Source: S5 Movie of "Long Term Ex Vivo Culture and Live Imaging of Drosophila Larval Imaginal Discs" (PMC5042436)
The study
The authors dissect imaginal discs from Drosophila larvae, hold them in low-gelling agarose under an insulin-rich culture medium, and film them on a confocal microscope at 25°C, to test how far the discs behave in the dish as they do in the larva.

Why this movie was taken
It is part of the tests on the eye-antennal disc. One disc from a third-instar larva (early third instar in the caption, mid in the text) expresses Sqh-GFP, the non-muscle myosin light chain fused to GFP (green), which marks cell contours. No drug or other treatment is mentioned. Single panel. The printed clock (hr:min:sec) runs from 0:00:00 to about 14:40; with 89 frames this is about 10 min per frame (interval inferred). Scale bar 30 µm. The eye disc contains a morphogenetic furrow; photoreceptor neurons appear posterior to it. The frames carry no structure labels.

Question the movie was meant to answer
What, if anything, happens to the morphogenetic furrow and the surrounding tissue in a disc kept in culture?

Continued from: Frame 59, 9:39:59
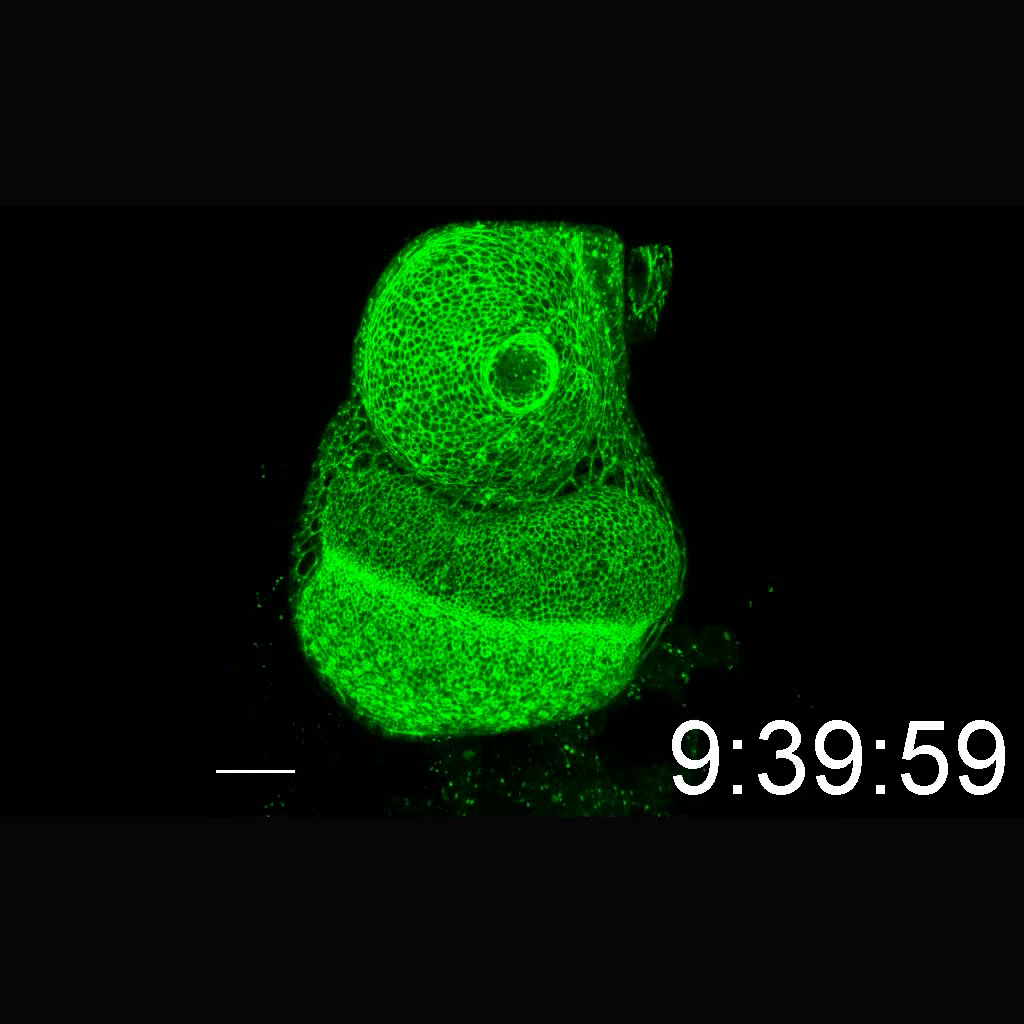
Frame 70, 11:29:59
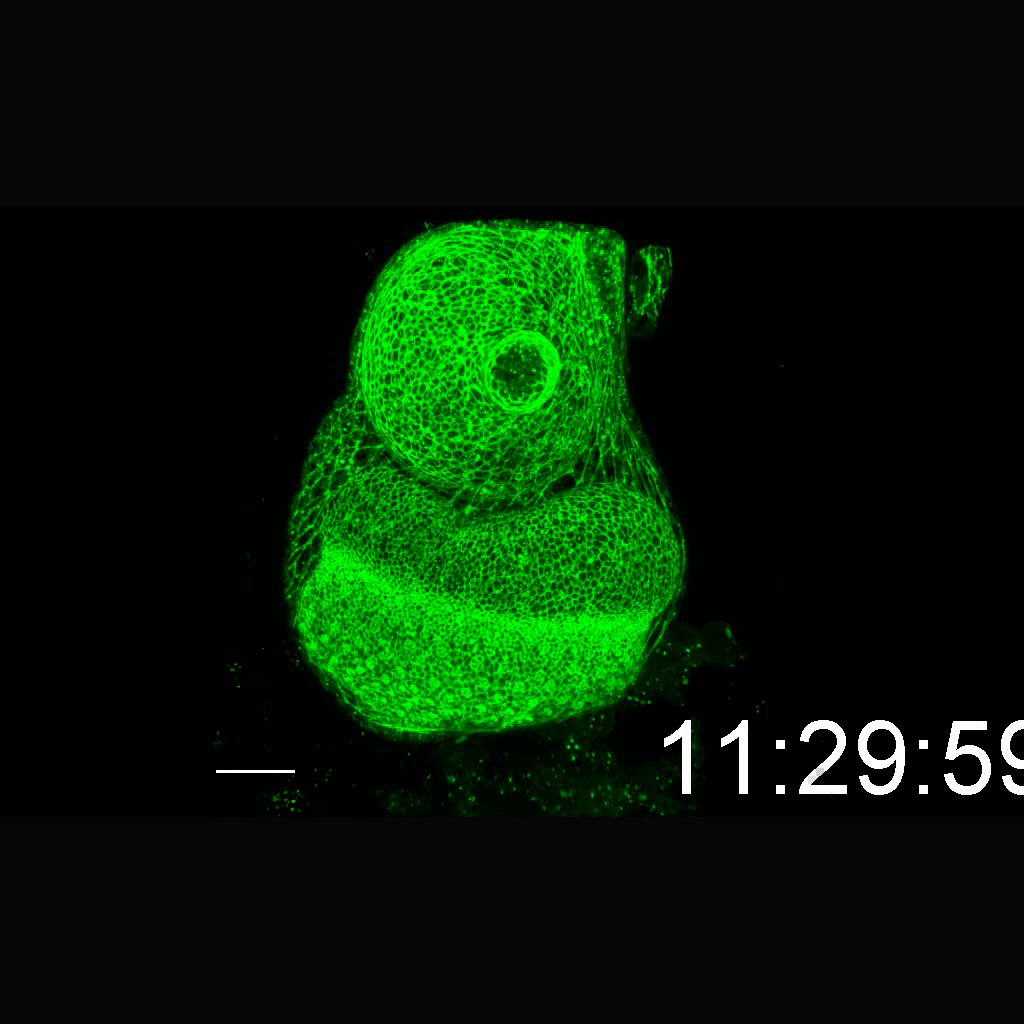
Recruitment at the furrow has stopped. The front shifts about 1.5 to 2 µm anteriorly in almost two hours, but the cells just ahead of it move 2 to 2.5 µm, so none are overtaken and they may even draw slightly away. Waning Hedgehog/Dpp relay or limited growth in culture could explain this, but myosin alone cannot separate them.

The scalloped row of clusters is lost. Rings that lay directly behind the front fade where they are, without being left farther back, and a fine, even mesh of small cells takes their place. These clusters may be losing their ring-like myosin or coming apart, or the imaged plane may have moved off the level where rings show. Farther back, rings near the posterior margin look larger and more distinct, consistent with older clusters maturing or coming into focus. The myosin band is still continuous but grades into the fine mesh behind it.

A shallow crease deepens in the anterior eye field while its rounded lobe stays full. Several gaps in the neck narrow as the strands there become longer and more aligned, suggesting tension between the eye and antennal parts rather than progressive tearing.

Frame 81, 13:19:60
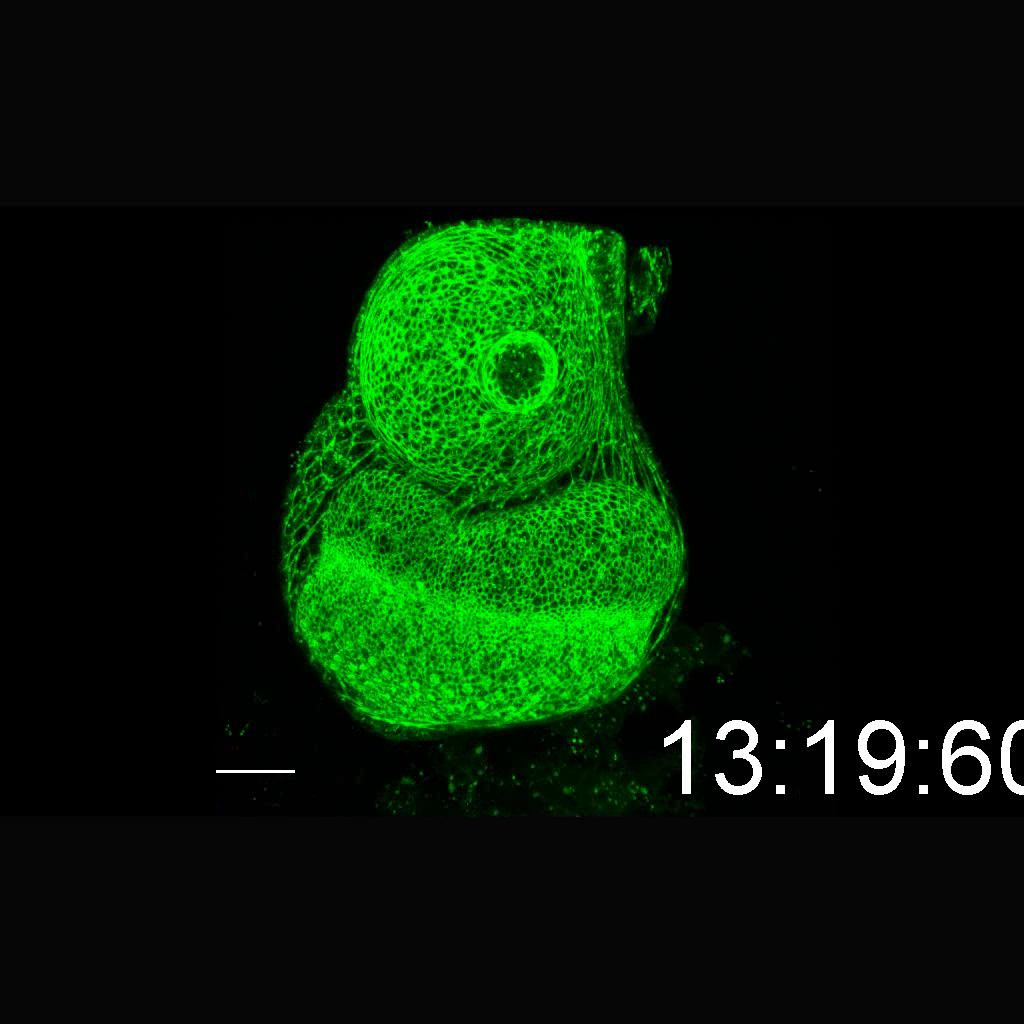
The furrow still recruits no new cells. Its front shifts about 2 µm toward the antenna, but the cells bordering it travel close to 3 µm, so the whole eye field is moving forward and the front does not gain on it. The posterior margin follows by about 1 µm. The same large cells can be followed just ahead of the band throughout, without shrinking into it.

The myosin band loses more of its contrast and its leading edge becomes grainier, especially in the middle, whereas the tissue around it stays bright. Apical constriction is probably less tightly aligned, although a shallower or tilted groove would look similar. Behind it, the ring-free mesh persists, and farther back many rings blur into compact myosin spots, through apical tightening of older clusters or a change in depth; no new row is evident.

Beside the eye field, large, thin-walled cells form a more open mesh, probably stretched peripodial or marginal epithelium. The neck opening flattens into a narrow cleft, so the disc keeps reshaping without visibly tearing.

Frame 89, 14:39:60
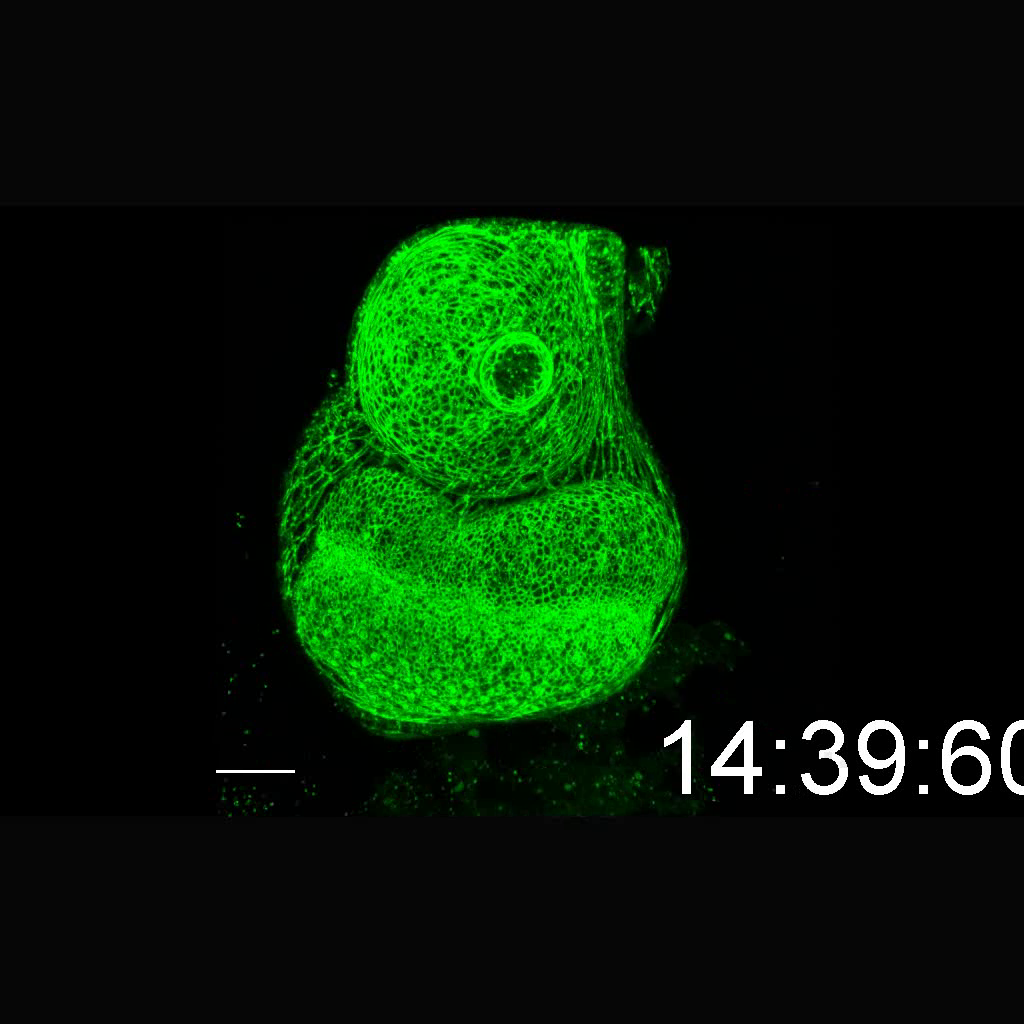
The furrow ends the recording as a standing band of constricted cells, without a visible advance through the tissue. Its front shifts 2 to 3 µm toward the antenna in eighty minutes, but the cells just ahead move slightly farther, about 3.4 µm, and the posterior margin draws in by 1 to 2 µm, so no recruitment shows. The cells at the front keep small, tight outlines that grade into the larger mesh ahead. Apical constriction is thus still held, but the cells beside it are not being drawn in. Myosin cannot tell whether signalling continues within the patterned zone.

Behind the front, the myosin band merges further into the patterned zone, where compact spots persist near the posterior margin, but no new row can be made out. In the antennal part, the rim of the circular fold thins and concentric arcs sharpen toward the disc edge, probably through continued folding or a change in depth. After almost fifteen hours the epithelium remains continuous and is still changing shape.

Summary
In the eye disc, differentiating cells signal forward, and the cells just ahead constrict their apices through actomyosin and form the morphogenetic furrow. From other work, Hedgehog and Dpp carry this relay, and photoreceptor clusters assemble behind the furrow. At 0:00 Sqh-GFP outlines a posterior crescent about 25 µm deep. By 1:50 it is about 33 µm deep, because the disc flattens or rolls and carries the furrow forward with its tissue. By 3:40 the furrow is a narrow myosin line with a scalloped row behind it, and rings are distinct at 5:30–7:10, probably young clusters. Between 1:50 and 5:30 the front gains about 4 µm on the cells ahead, then only about 1 µm by 9:40, and nothing after that. The rings nearest the front fade from about 8 to 11 h. At 14:40 the patterned zone is about 45 µm deep and its myosin line is broader and less distinct. Meanwhile a circular fold forms in the antennal part, the neck cleft reshapes, and flanking cells become drawn out. Sqh-GFP roughly doubles in most regions after about 6:50, even in a detached fragment, so overall brightness does not measure furrow contractility.

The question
The movie answers this partly. The furrow persists for almost fifteen hours, and its front shifts about 27 µm toward the antenna at mid-field while the posterior margin draws in about 7 to 8 µm the same way. Most of that shift is tissue movement. In the first two hours cells ahead of the front move at least as far as the front itself. True gain on the anterior cells totals about 5 µm, roughly two cell diameters, and nearly all of it falls between 1:50 and 5:30. From 9:40 the cells ahead move 1 to 2 µm farther than the front, so recruitment has ceased or is too small to detect. This is far below the one row per 35 to 150 minutes reported in larvae (PMC10117938). The deepening of about 8 µm after 5:30 comes mainly from spreading of the patterned zone. The surrounding epithelium stays continuous but changes shape. Myosin alone cannot establish neuronal differentiation, and without an in vivo control the cause of the arrest remains open.

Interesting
First, young clusters may fail to hold together once the furrow stops. Rings and scallops lie directly behind the front at 5:30–7:50, then fade where they are and give way to a fine mesh by about 11 h, while rings near the posterior margin become compact spots. The clusters may be losing their myosin or coming apart, or the imaged plane may have changed. Confidence is moderate that the rings fade, low on the cause; Atonal and Elav reporters with full z-stacks would test it.

Second, the circular antennal contour appears by about 1:20, widens to about 31 µm across the rim at 3:40, tightens to about 26–28 µm by 7:00–7:50 and then holds, while its rim thickens inward. It could be a segmental fold that begins but cannot evert without enough ecdysone. I am fairly sure of a fold, unsure of the cause; optical cross-sections with and without added ecdysone would help.

Third, long, aligned cells accumulate beside the neck and eye margin by 11:30–14:40. They are probably peripodial or marginal cells under tension, though rolling could simply expose them. Pull from this tissue might also explain why the eye field slides toward the antenna. Confidence is moderate for the stretching and low for the pull; laser cuts measuring recoil, with a peripodial-specific marker, would distinguish these.

